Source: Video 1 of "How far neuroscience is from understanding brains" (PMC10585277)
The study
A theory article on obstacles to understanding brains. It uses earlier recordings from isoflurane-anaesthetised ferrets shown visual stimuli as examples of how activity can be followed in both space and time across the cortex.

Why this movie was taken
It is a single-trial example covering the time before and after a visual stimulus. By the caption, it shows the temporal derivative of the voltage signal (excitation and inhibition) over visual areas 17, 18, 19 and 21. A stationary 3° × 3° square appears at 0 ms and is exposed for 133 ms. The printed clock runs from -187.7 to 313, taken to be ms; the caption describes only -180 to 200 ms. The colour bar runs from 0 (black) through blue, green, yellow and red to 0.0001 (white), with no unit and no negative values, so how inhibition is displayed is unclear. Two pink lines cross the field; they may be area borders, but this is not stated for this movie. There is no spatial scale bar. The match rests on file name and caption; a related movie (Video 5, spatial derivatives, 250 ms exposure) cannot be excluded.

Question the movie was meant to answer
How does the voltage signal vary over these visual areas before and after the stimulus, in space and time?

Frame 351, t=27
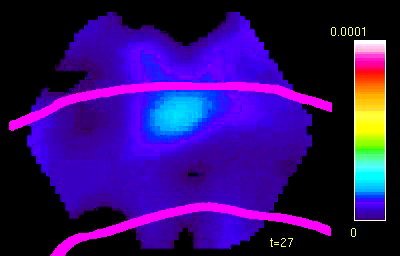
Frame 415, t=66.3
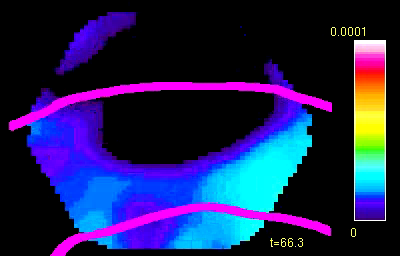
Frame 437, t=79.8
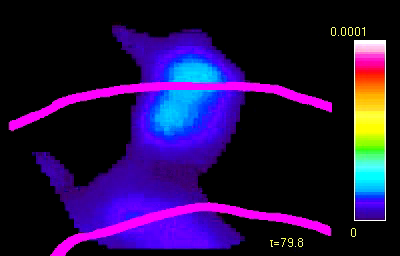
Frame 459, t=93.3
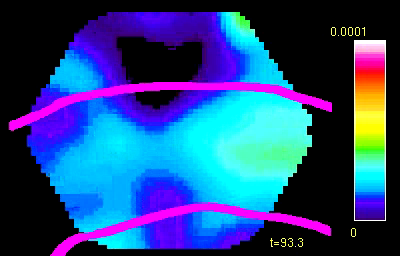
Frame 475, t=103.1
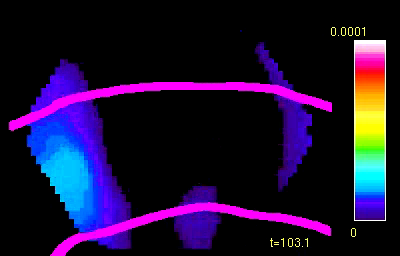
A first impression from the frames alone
Square offset may reset a repeating depolarisation cycle: the first repeat follows about 52 ms after both the on-volley and the later volley. Seen: rises start at about 23, 76, 115, 160, 177 and 229 ms. The gap from the first volley to its repeat (23 to 76) is about 53 ms, and the gap from the probable off-volley to its repeat (177 to 229) is about 52 ms. During the exposure the later gaps shorten to about 39 and 45 ms. Inference: onset and offset may each start the same cycle of excitation, delayed inhibition and recovery, so that the 160 ms rise is the last cycle of the on-rhythm and the 177 ms rise restarts it. This would turn an irregular series into two phase-reset sequences. Ringing from a temporal filter and coincidence in one trial are serious alternatives.

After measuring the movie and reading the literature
Square's offset evokes a second, onset-like cortical volley
In one trial, the ferret's visual cortex gives a second burst after a small square disappears, shaped like the burst at its appearance; whether both bursts start the same 52-millisecond cycle could not be tested and most of the evidence is against it.

The tests that would decide this claim, repeated trials with several exposures and raw traces, could not be run. One trial is available; the only longer-exposure movie, Video 5, ends at 183.5 ms, before its offset at 250 ms, and Videos 2 and 3 show moving bars.

A square shown for 133 ms to an anaesthetised ferret drives a large volley at the early response site, and smaller rises follow. The first reader proposed that onset and offset each start one cycle, because a repeat follows about 52 ms after both volleys.

All six listed rises are present, starting at 22, 79, 117, 162, 178 and 231 ms and peaking at 0.24-0.94 of full scale against 0.09 at this site before the stimulus. Two small ones were missed, at 145 and 211 ms.

One part of the interpretation holds for this trial. Of five later rises, one, at 178 ms, copies the ON map (r = 0.84-0.90; pre-stimulus windows reach 0.19). It peaks 135 ms after the ON peak. A published study with a 133 ms square found ON and OFF firing peaks 136.0 ± 1.2 ms apart and OFF times that follow offset across five exposures. It is most likely that known OFF response. One mismatch: the published mean dips 28-33 ms after offset, where this trial rises.

The shared cycle is not supported. In its favour, onset gaps agree within 4 ms at 7 of 7 thresholds when the small 211 ms rise is skipped, pixel medians are 56.5 and 52.8 ms, and coarse sequence matching gives similar steps of about 46 and 48 ms. Against it, 0 of 5 other timing measures agree: site peaks 33 and 50 ms, site centroids 42 and 51, whole-field peaks 39 and 51.5, whole-field centroids 43 and 53, quiet intervals 17 and 37. The gaps do not covary across pixels, the repeats have unrelated maps, and gaps of 38 and 45 ms during exposure break a fixed cycle. Random events match first and last gaps within about 4 ms in 12-13% of draws, and the first with any later gap in about 40%. If the OFF volley began at 162 ms, the gap would be 69 ms.

Filter ringing fits poorly, since peaks do not decay and waves change map. Irregular single-trial waves around ordinary ON and OFF volleys fit best (about 73%). What causes those waves is untested, and the display hides negative derivatives. Related ferret work found similar onset and offset sequences but no periodic spiking in 1312 leads. The passages and figures read in the source paper discuss neither OFF volley nor reset.

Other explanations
Offset resets a shared ~52 ms cycle (about 9%). For: onset gaps alike at 7 of 7 thresholds; similar sequence-matched steps; sound OFF volley. Against: 0 of 5 other timing measures agree, a rise at 211 ms, unlike repeat maps, 38 and 45 ms gaps during exposure, one repeat after the OFF volley, only a faint whole-field rise near 278 ms. Untested: exposure series, repeat trials.
Ringing of a temporal filter (about 8%). For: smooth traces, unknown filter. Against: peaks do not decay (0.94, 0.28, 0.26, 0.41, 0.44, 0.24), gaps run from 16 to 56 ms, and the waves travel and change map. Untested: raw traces.
Residual pulse artefact or noise, for the small late waves (about 10%). For: the related study needed a dedicated pulse subtraction; some local pre-stimulus sites reach 0.24 and 30 edge pixels exceed 0.3, as high as the weakest late wave. Against: at the site itself late waves are 0.24-0.44 versus 0.094 before the stimulus.
OFF volley starts at 162 ms (not exclusive of the above). For: 29 ms after offset, close to the 22 ms ON latency. Against: weak ON-map match (0.26, 0.02), published OFF peak at 178 ms. If true, the gap to 230 ms becomes about 69 ms and the equality is lost.

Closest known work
Nearest: PMC2441438 (opened): ferret areas 17/18, dye imaging, squares of 25-250 ms including 133 ms. Same: ON and OFF volleys at the 17/18 border, OFF time set by offset, d(ΔV)/dt falling after offset and then rising. Differs: 2.5° square, averages of 16-30 files with background subtracted, no repeat cycle in the passages read. Left as new: only the similar ON and OFF maps in a single trial, and an untested gap coincidence.
PMC4987378 (opened): ferret spiking, same research line. Onset and offset of a stationary square give a similar chain of events; no limit cycles, no periodic spiking in 1312 leads. Mostly moving stimuli, and spikes rather than dye.
PMC6287086 (opened): cat superior colliculus under isoflurane; oscillatory responses to onset and offset of a flashed spot, phase reset discussed. Other structure, single units.
PMC2936513 (opened): dye-imaging model; cites feedback locked to offset of a first square in ferrets; no ON/OFF rhythm reset in passages read.
PMC3691547 (opened): derivative of the dye signal for moving bars, some data temporally filtered.

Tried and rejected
Rejected on checking my own numbers: the idea that equal onset gaps depend on threshold; they hold at 7 of 7 once the 211 ms rise is skipped. Also tried: peaks and centroids, per-pixel gaps, map correlation with a pre-stimulus null, sequence matching, autocorrelation, random-event simulation. No splice seen: largest frame changes are at 60-65 and 194 ms, the ends of volleys. Video 5 apex height as a proxy gave rises near 51, 86 and 129-139 ms during its exposure; the first step (35 ms) is not 52 ms, but rendering confounds it and the movie ends before offset. The first run of that script ran out of memory on Video 3. Ten searches found no report of a 52 ms ON/OFF reset.

